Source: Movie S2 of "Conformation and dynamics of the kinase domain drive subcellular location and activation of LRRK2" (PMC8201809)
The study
The authors ask how the kinase domain of LRRK2 and its inhibitors affect where the protein sits in cells, combining live imaging with biochemistry, mass spectrometry and simulations.

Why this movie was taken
It is the washout part of a live-imaging test of the kinase inhibitor MLi-2, which earlier work had shown to bring LRRK2 into cytoplasmic filaments. HEK293T cells transiently express full-length LRRK2 with the G2019S mutation, tagged with YFP (green, shows where the LRRK2 protein is). Cells had been treated with 100 nM MLi-2, which was then washed out. Single panel; confocal maximum-intensity projections, one every 11 min, 18 frames. The printed clock (bottom left) runs from 0 to about 3 h 7 min; it is unsure whether zero is exactly the moment of washout. The coloured bar at bottom right marks time only. No scale bar.

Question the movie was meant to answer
Does the distribution of LRRK2-G2019S in the cell change after the inhibitor is removed, and if so how and over what time?

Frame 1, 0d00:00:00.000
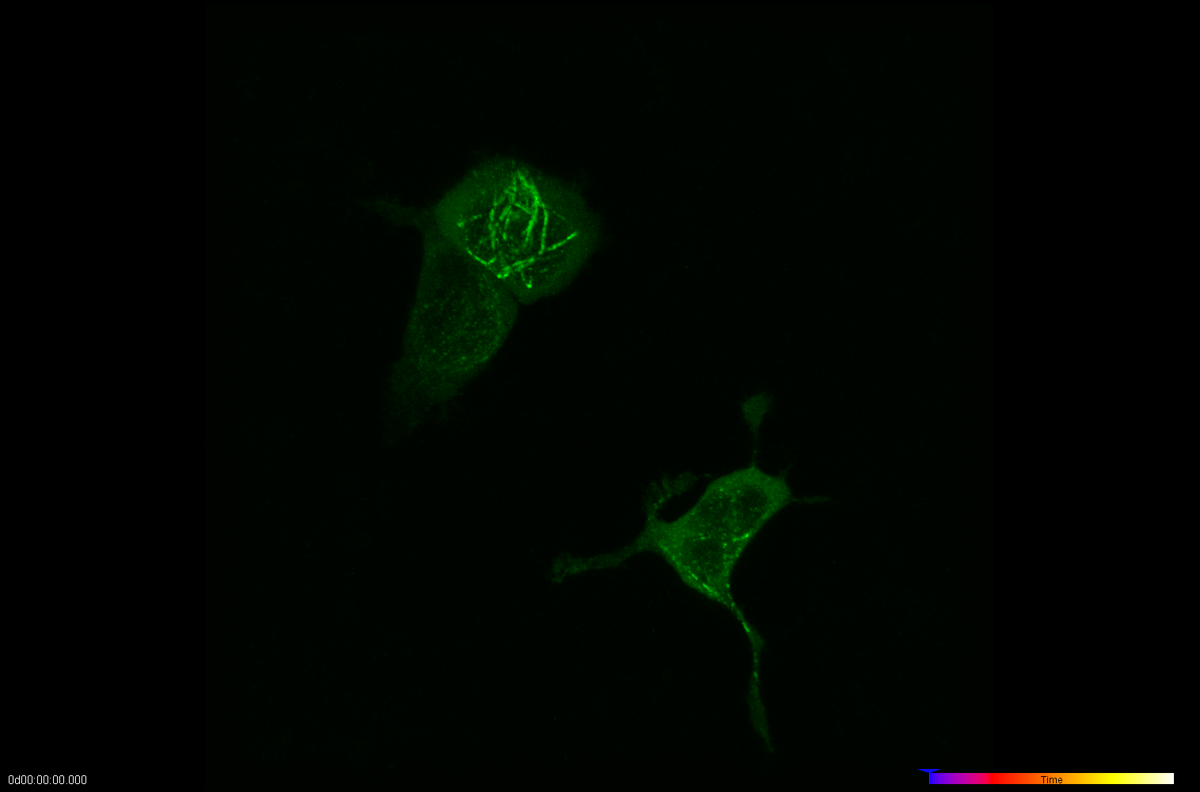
LRRK2 is a large protein in which a Roc-COR GTPase module sits beside a kinase domain, flanked by protein-interaction domains. It normally exchanges between a cytosolic pool and membranes, where it phosphorylates Rab GTPases. G2019S, in the kinase's DYG motif, raises that activity. MLi-2 occupies the ATP pocket, blocking catalysis while holding the kinase in a closed, active-like shape. In other work this conformation favours LRRK2 assembling along microtubules, so the filaments probably report a shape of the protein rather than its activity. Because MLi-2 binds reversibly, washout asks whether the filaments come apart once the pocket is free, and how fast.

At the start the cells still carry the inhibitor-associated state, though unequally. In the rounded upper cell, LRRK2-YFP is concentrated in long, thick, crossing filaments over a dimmer cytosolic pool. Its attached neighbour holds mostly diffuse protein with fine puncta. The spindly cell has puncta and short linear segments, some running into its long process as microtubule tracks would, and its nucleus largely excludes the protein. Differences in transient expression could explain this spread, since assembly depends on concentration, but drug may also already be leaving. Microtubules are not labelled, so that association remains inferred.

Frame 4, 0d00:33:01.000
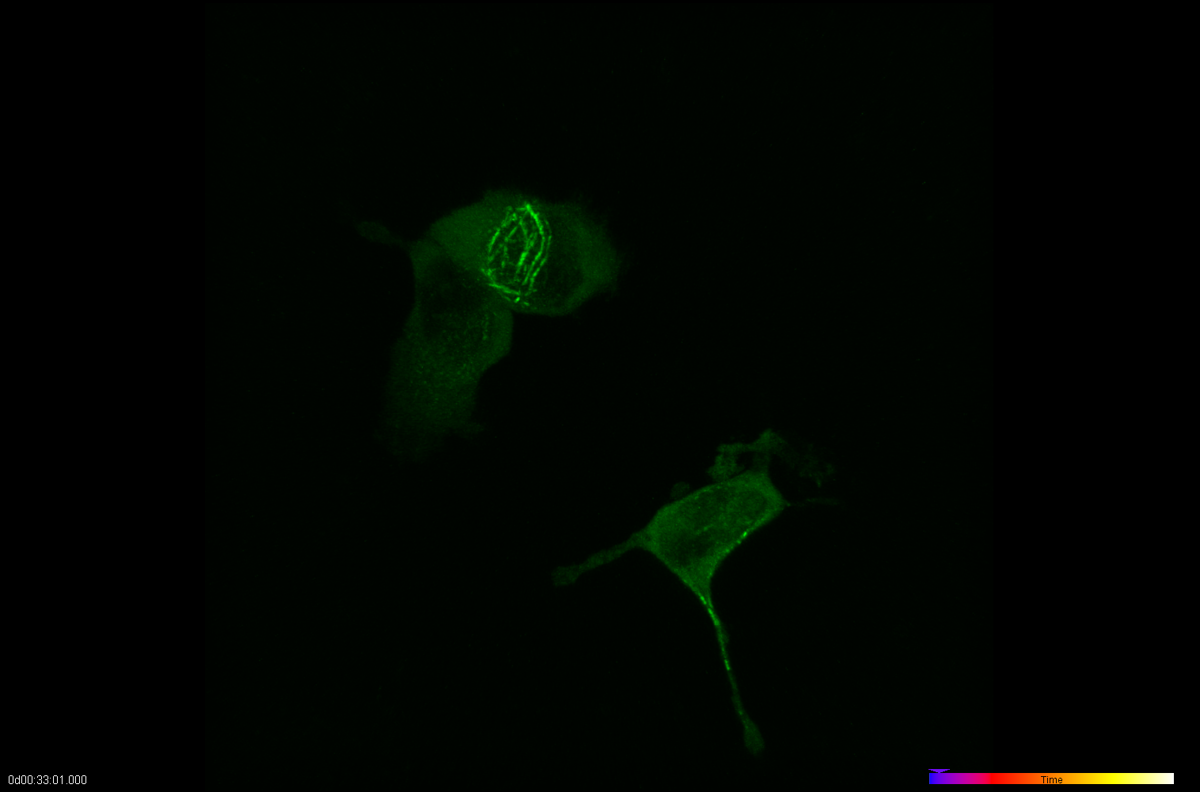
LRRK2 assemblies are beginning to come apart, though not everywhere at once. In the rounded cell, the long filaments that reached outward at first are thinner and shorter by 22 min and largely gone by 33 min, leaving a compact basket of curved, nested filaments that is still bright; about a quarter of its filament signal has gone. The spindly cell loses most of the puncta in its body and its protein becomes more diffuse, and the neighbour's puncta fade. The segments in the spindly cell's long process are different: they lose no signal, but lie farther out in each frame, and the bright stretch along the body's lower edge moves into the neck of the process, while its tip stays put. LRRK2 there probably rides microtubules that slide or grow outward.

The losses fit MLi-2 leaving the ATP pocket and LRRK2 molecules dissociating. Thick bundles may last longer because each molecule has more partners, or because drug remains bound. The diffuse pool does not brighten, so return to the cytosol is not shown directly. Bleaching alone would not remove selected filaments, but microtubule movement could gather them as the cell changes shape. The spindly cell's active ruffling shows it remains motile.

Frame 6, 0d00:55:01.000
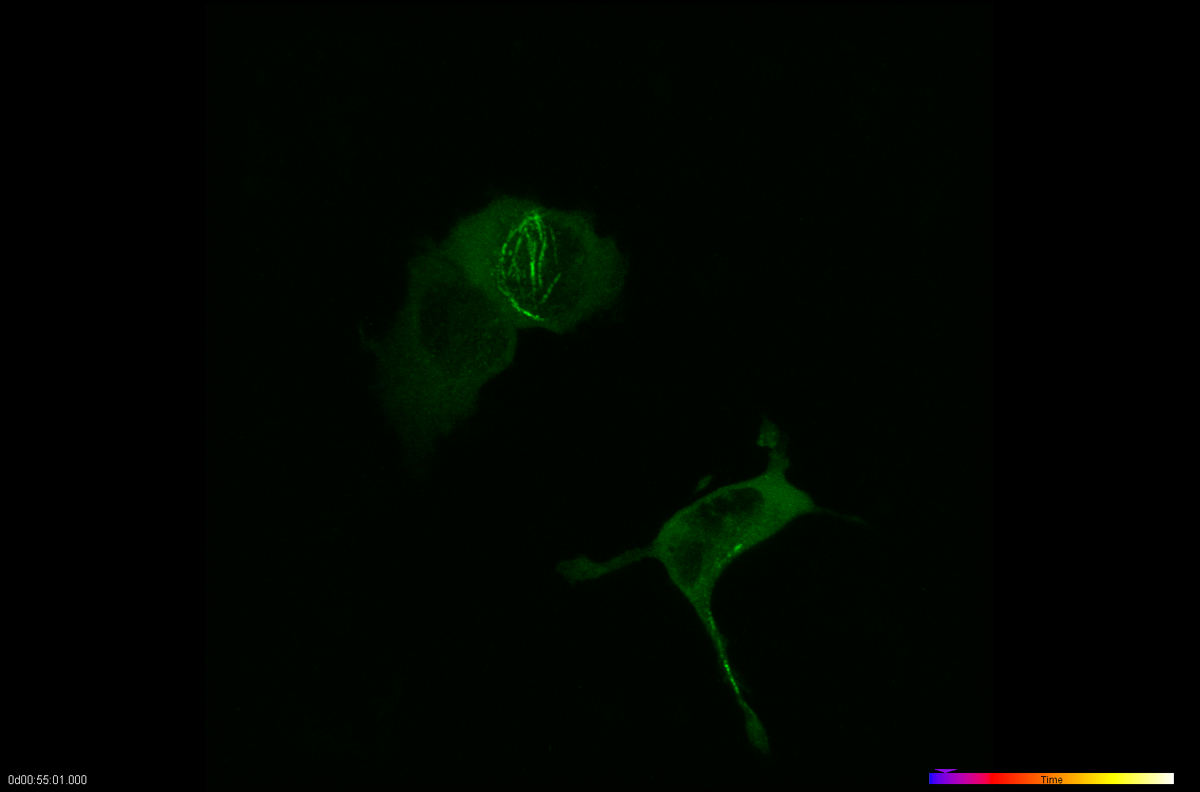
LRRK2 continues to leave its assemblies in the rounded cell at least as fast as before, and by 55 min about half of the starting filament signal is left. The nested filaments look interrupted and beaded at 44 min, and by 55 min they are thinner and more loosely spaced, fanning from a common point near the cell's upper edge. Gaps along their length suggest that LRRK2 is lost at many sites rather than only from the ends, as might happen if molecules detach individually from a microtubule that remains. The changing arrangement of the strands also suggests that the underlying tracks are moving, so not every lost segment need be disassembly.

The spindly cell's body is now mostly diffuse, with one short bright stretch along its edge. The segments in its long process are about as strong as at the start and have moved on past its middle, so transport outpaces loss there. Its cytosol looks slightly brighter than at 33 min and the nucleus darker, a weak hint that released protein rejoins the soluble pool, though a change in cell thickness could explain both. The neighbour has lost nearly all its puncta. The spindly cell has the brighter diffuse pool yet lost its body assemblies sooner than the rounded cell, so soluble LRRK2 concentration alone does not set how long assemblies survive.

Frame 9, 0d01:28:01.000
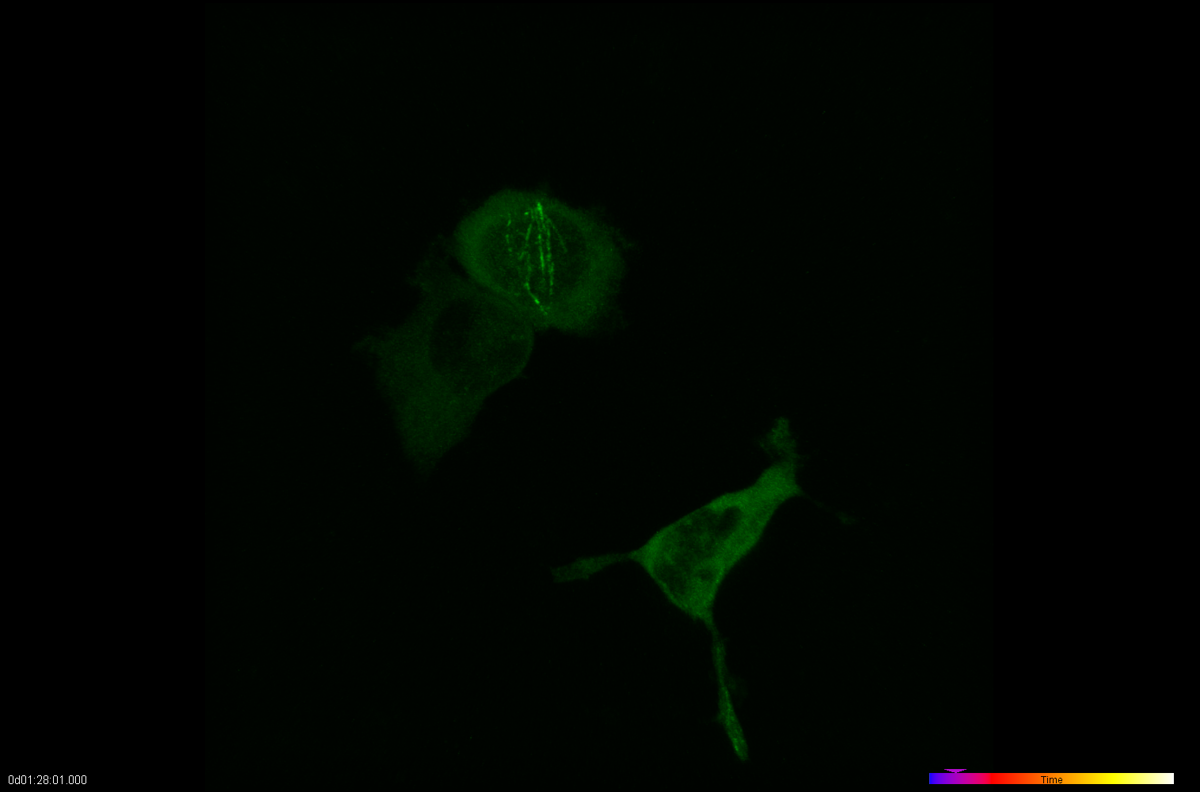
LRRK2 has almost completed its return to a diffuse distribution in the spindly cell, while the rounded cell still holds about a quarter of its filament signal in a sparse set of strands. In the spindly cell, the stretch along the edge shrinks through 66 and 77 min and is down to a few faint dots by 88 min. The bright segment in its long process finishes its outward journey: it reaches the base of the swollen tip at 66 min, is a short clump inside the tip at 77 min, and is only a faint streak at 88 min. Stepwise advance over earlier frames favours carriage on a sliding or growing microtubule over loss of the nearer part first, and the assembly fades as it arrives.

In the rounded cell, the outer curved filaments break into rows of dots and the lower arc shrinks to a short piece. The remaining strands still converge near the same point and cross the region of the dim nucleus, probably passing over or under it. Thinning along paths that roughly persist supports LRRK2 detaching from a surviving track, presumably microtubules. The cytosol does not clearly brighten here, so recovery of the soluble pool remains unproven.

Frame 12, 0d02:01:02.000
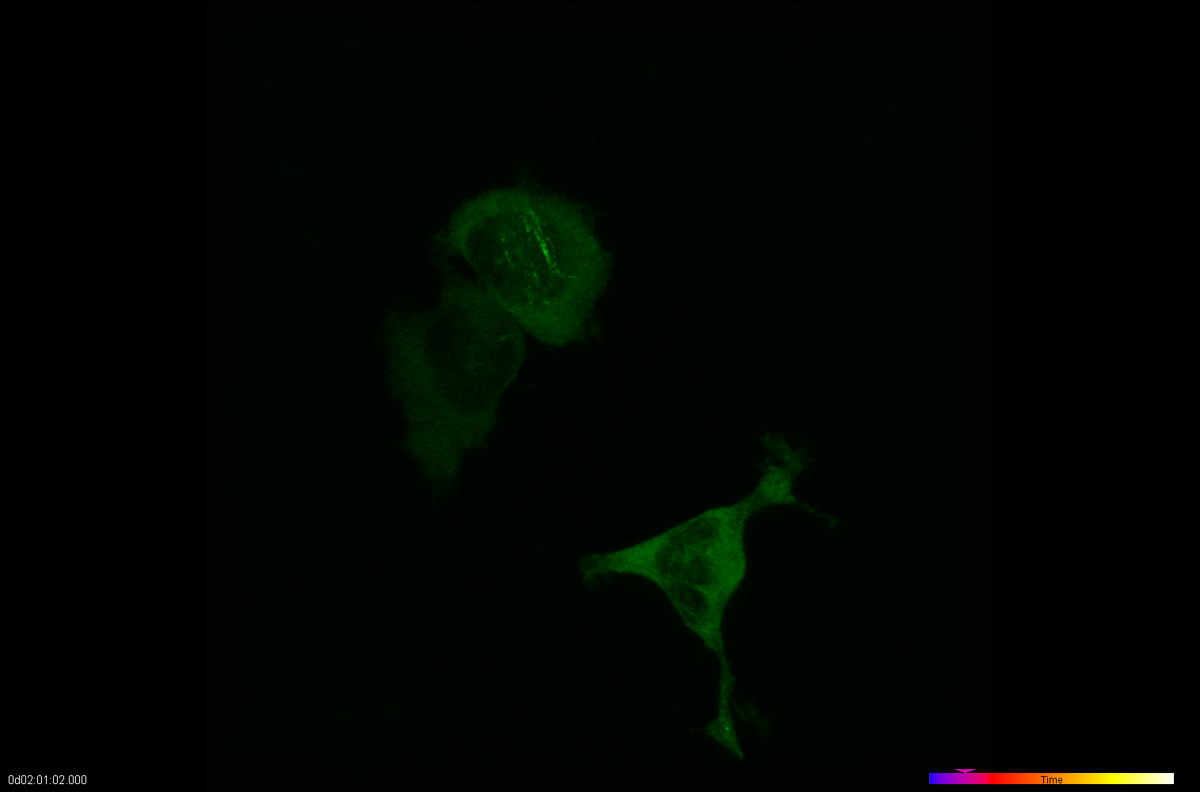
LRRK2 is now leaving even its most stable assemblies, and the rounded cell's filament array is losing its continuity. The long strands are still mostly traceable at 99 min, but by 110 min their lower halves have broken into dots. By 121 min one bright strand remains, with a thin piece bent outward at its lower end, among short fragments that no longer form a clear converging fan; about 15% of the starting filament signal is left. Patchy loss again fits molecules detaching along a track, while the bend suggests that the track, probably a microtubule, is still being moved. This strand may survive because LRRK2 released there is quickly recaptured, or because some MLi-2 remains in the cell.

The spindly cell stays diffuse apart from a few small puncta, with no filaments re-forming. Meanwhile cytoplasm fills and broadens its left-hand process, and the tip of its long process spreads, so the cell is still remodelling. In the otherwise diffuse neighbour, one small spot beside the nucleus, facing the rounded cell, becomes clear at 110 min and is still there at 121 min. The rounded cell's cytosol is no brighter than at the start, so its released protein is not seen accumulating; spread through the cell's depth, it would add little to a projection that shows only the brightest plane.

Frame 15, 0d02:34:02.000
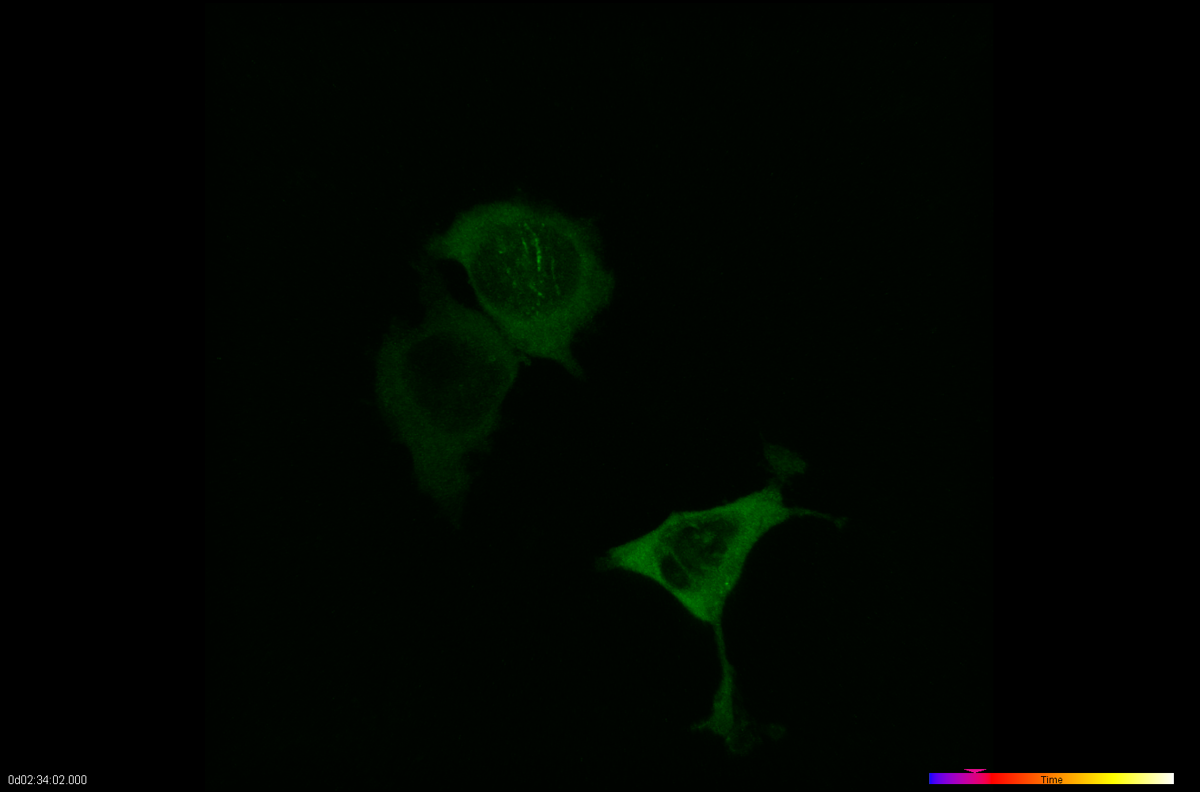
LRRK2 keeps leaving the rounded cell's last filaments, but slowly: this is the tail of a process whose filament signal fell almost steadily over the first 100 min, to about a fifth, and now flattens near a tenth. The main strand is still bright at 132 min, with a short segment set sharply across its lower end. By 143 min the strand is thinner and the crosspiece faint, and by 154 min a short, slender strand remains beside roughly parallel rows of dots. The altered angles suggest that the tracks, presumably microtubules, are still shifting as LRRK2 detaches. The survivors nearly all overlie the nucleus, perhaps because a stable perinuclear bundle lies there, though the low nuclear background also makes them easier to see.

The neighbour and spindly cell remain essentially diffuse, with only a few puncta and no clear return of filaments; the neighbour's spot beside its nucleus stays, varying in brightness. The spindly cell's cytosol brightens only slightly while its left-hand process retracts and cytoplasm fills the base of the upper one. Thickening probably explains that gain, since few assemblies were left to release protein.

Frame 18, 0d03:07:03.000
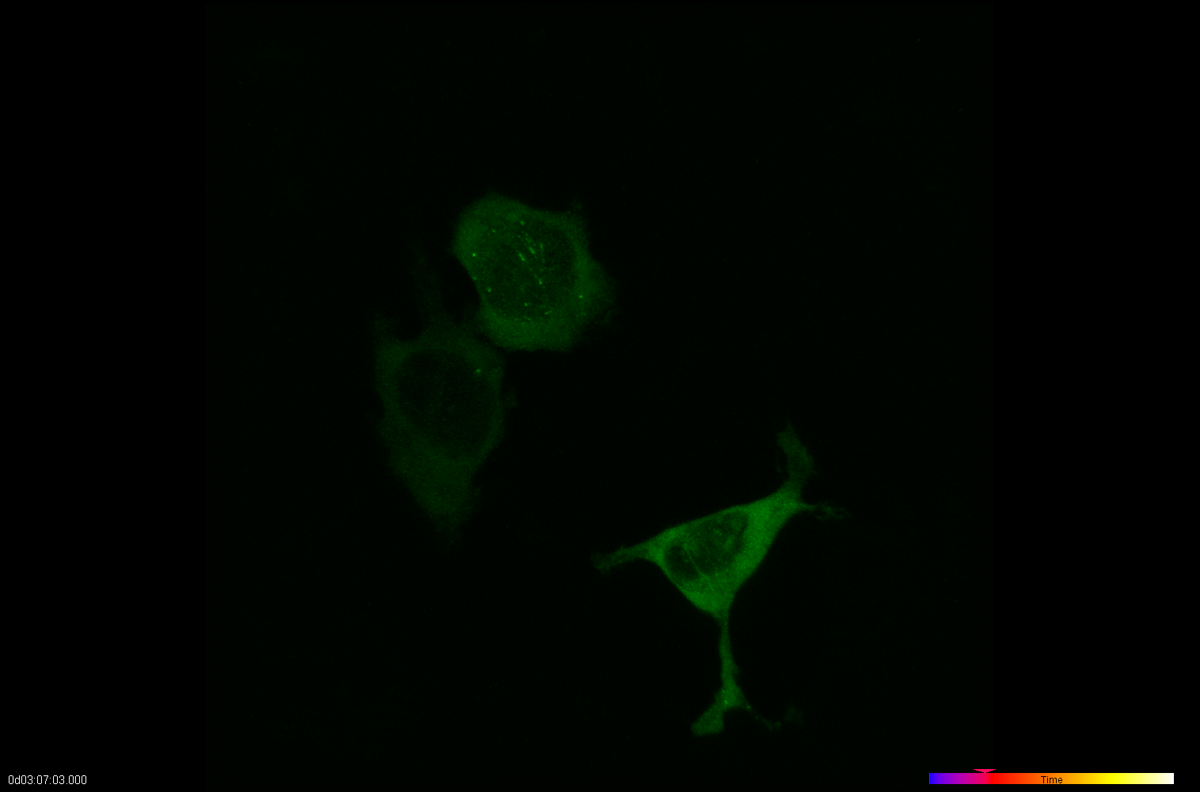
LRRK2 has nearly finished leaving its filaments, but the rounded cell does not reach a fully diffuse state: its residual signal has hardly fallen since about 143 min and stays near a tenth of the start. Its few roughly parallel strands over the nucleus persist as short pieces through 165 and 176 min and are a few dashes at 187 min. Separate bright dots make up more of what remains: one lies over the lower part of the nuclear region at 176 min, and several lie near the cell's edges at 187 min. In the neighbour, the spot present beside the nucleus for more than an hour becomes sharper and brighter. These could be filament remnants, small aggregates or LRRK2 on vesicles, and the neighbour's single juxtanuclear spot could also be centrosomal; without markers they cannot be told apart.

The spindly cell stays diffuse while its processes remodel. The thin line across its nuclear region is probably cytoplasm in a cleft between nuclear lobes, though a residual filament is possible.

Overall, the inhibitor-associated assemblies are largely reversible over one to three hours, with the richest array slowest to dissolve. That fits MLi-2 loss releasing LRRK2, but kinase activity is not measured and there is no unwashed control here. Bleaching is unlikely to be the main cause, since the spindly cell's total signal ends about a fifth higher than it began.

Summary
LRRK2 moves between a soluble pool and assemblies. MLi-2 holds its kinase domain in a closed shape that, in other work, favours filaments on microtubules (PMC9758056, PMC10127209). After washout, the free ATP pocket should let the protein relax and detach. At 0 min the rounded cell carries thick crossing filaments, the spindly cell puncta and short segments, and the neighbour fine puncta over diffuse protein. By 33 min the outer filaments and many puncta have faded. By 55 min the neighbour is almost diffuse, and the rounded cell keeps a nested, beaded array with about half its filament signal. In the spindly cell's long process, segments keep their strength for 55 min while moving outward, then fade at the tip; by 88 min the cell is nearly all diffuse. By 121 min the rounded cell's array has broken into one main strand and fragments. About a tenth of its filament signal remains at 154 min and little less at 187 min, as dashes and dots. The densest array therefore lasts longest, probably because released LRRK2 is recaptured or has more partners. The cells remodel their processes throughout, and no filaments visibly re-form.

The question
Yes: LRRK2-G2019S shifts from filaments and puncta to a mainly diffuse cytoplasmic distribution. The change starts within about 33 min, is nearly complete by 88 min in the spindly cell, and is still incomplete at 187 min in the rounded one, whose filament signal halves in about 55 min, falls to a fifth by 99 min and then levels off. The frames at 0, 55, 88, 154 and 187 min show this. The movie answers the distribution question clearly for these three cells, but the cause only partly. There is no unwashed control, drug level or kinase readout, and zero may not be the washout moment. The rounded cell's cytosol does not brighten, so transfer to the soluble pool is inferred from filament loss. Bleaching is unlikely to be the main cause: the spindly cell's total signal rises by about a fifth, although the neighbour's diffuse signal dims as it spreads. In a companion movie sampled about as often, whose treatment is not identified, filaments dim but stay traceable for over 3.5 h.

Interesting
1. Filaments become beaded before vanishing (44–121 min), and segments in the spindly cell's process travel from its neck to its tip (0–77 min). LRRK2 may leave at many sites along an intact microtubule that itself slides or grows. Moderately sure of the movement, less of the mechanism; 11-min intervals could hide exchange. Test by faster two-colour imaging with labelled tubulin, and photobleaching of single filaments.

2. The last strands lie over the nucleus of the rounded cell (88–187 min). They may mark a distinct microtubule subset, or only the densest original bundle. Low confidence, since it is one cell and the dim nucleus improves contrast. Roc-COR mutant LRRK2 prefers deacetylated microtubules (PMC4208097), so the subset need not be the acetylated one. Test by staining for acetylated and detyrosinated tubulin, and by relating filament lifetime to expression across many cells.

3. Separate dots appear in the rounded cell late on (176–187 min), and one spot beside the neighbour's nucleus, clear from 110 min, brightens. In companion movies, some cells with otherwise diffuse LRRK2 already carry a few bright dots before filaments form, so dots may belong to the filament-free state; LRRK2 on vesicles, remnants or aggregates are all possible. Low confidence. Test with lysosome, endosome, centrosome and phospho-Rab markers, and by re-adding MLi-2.

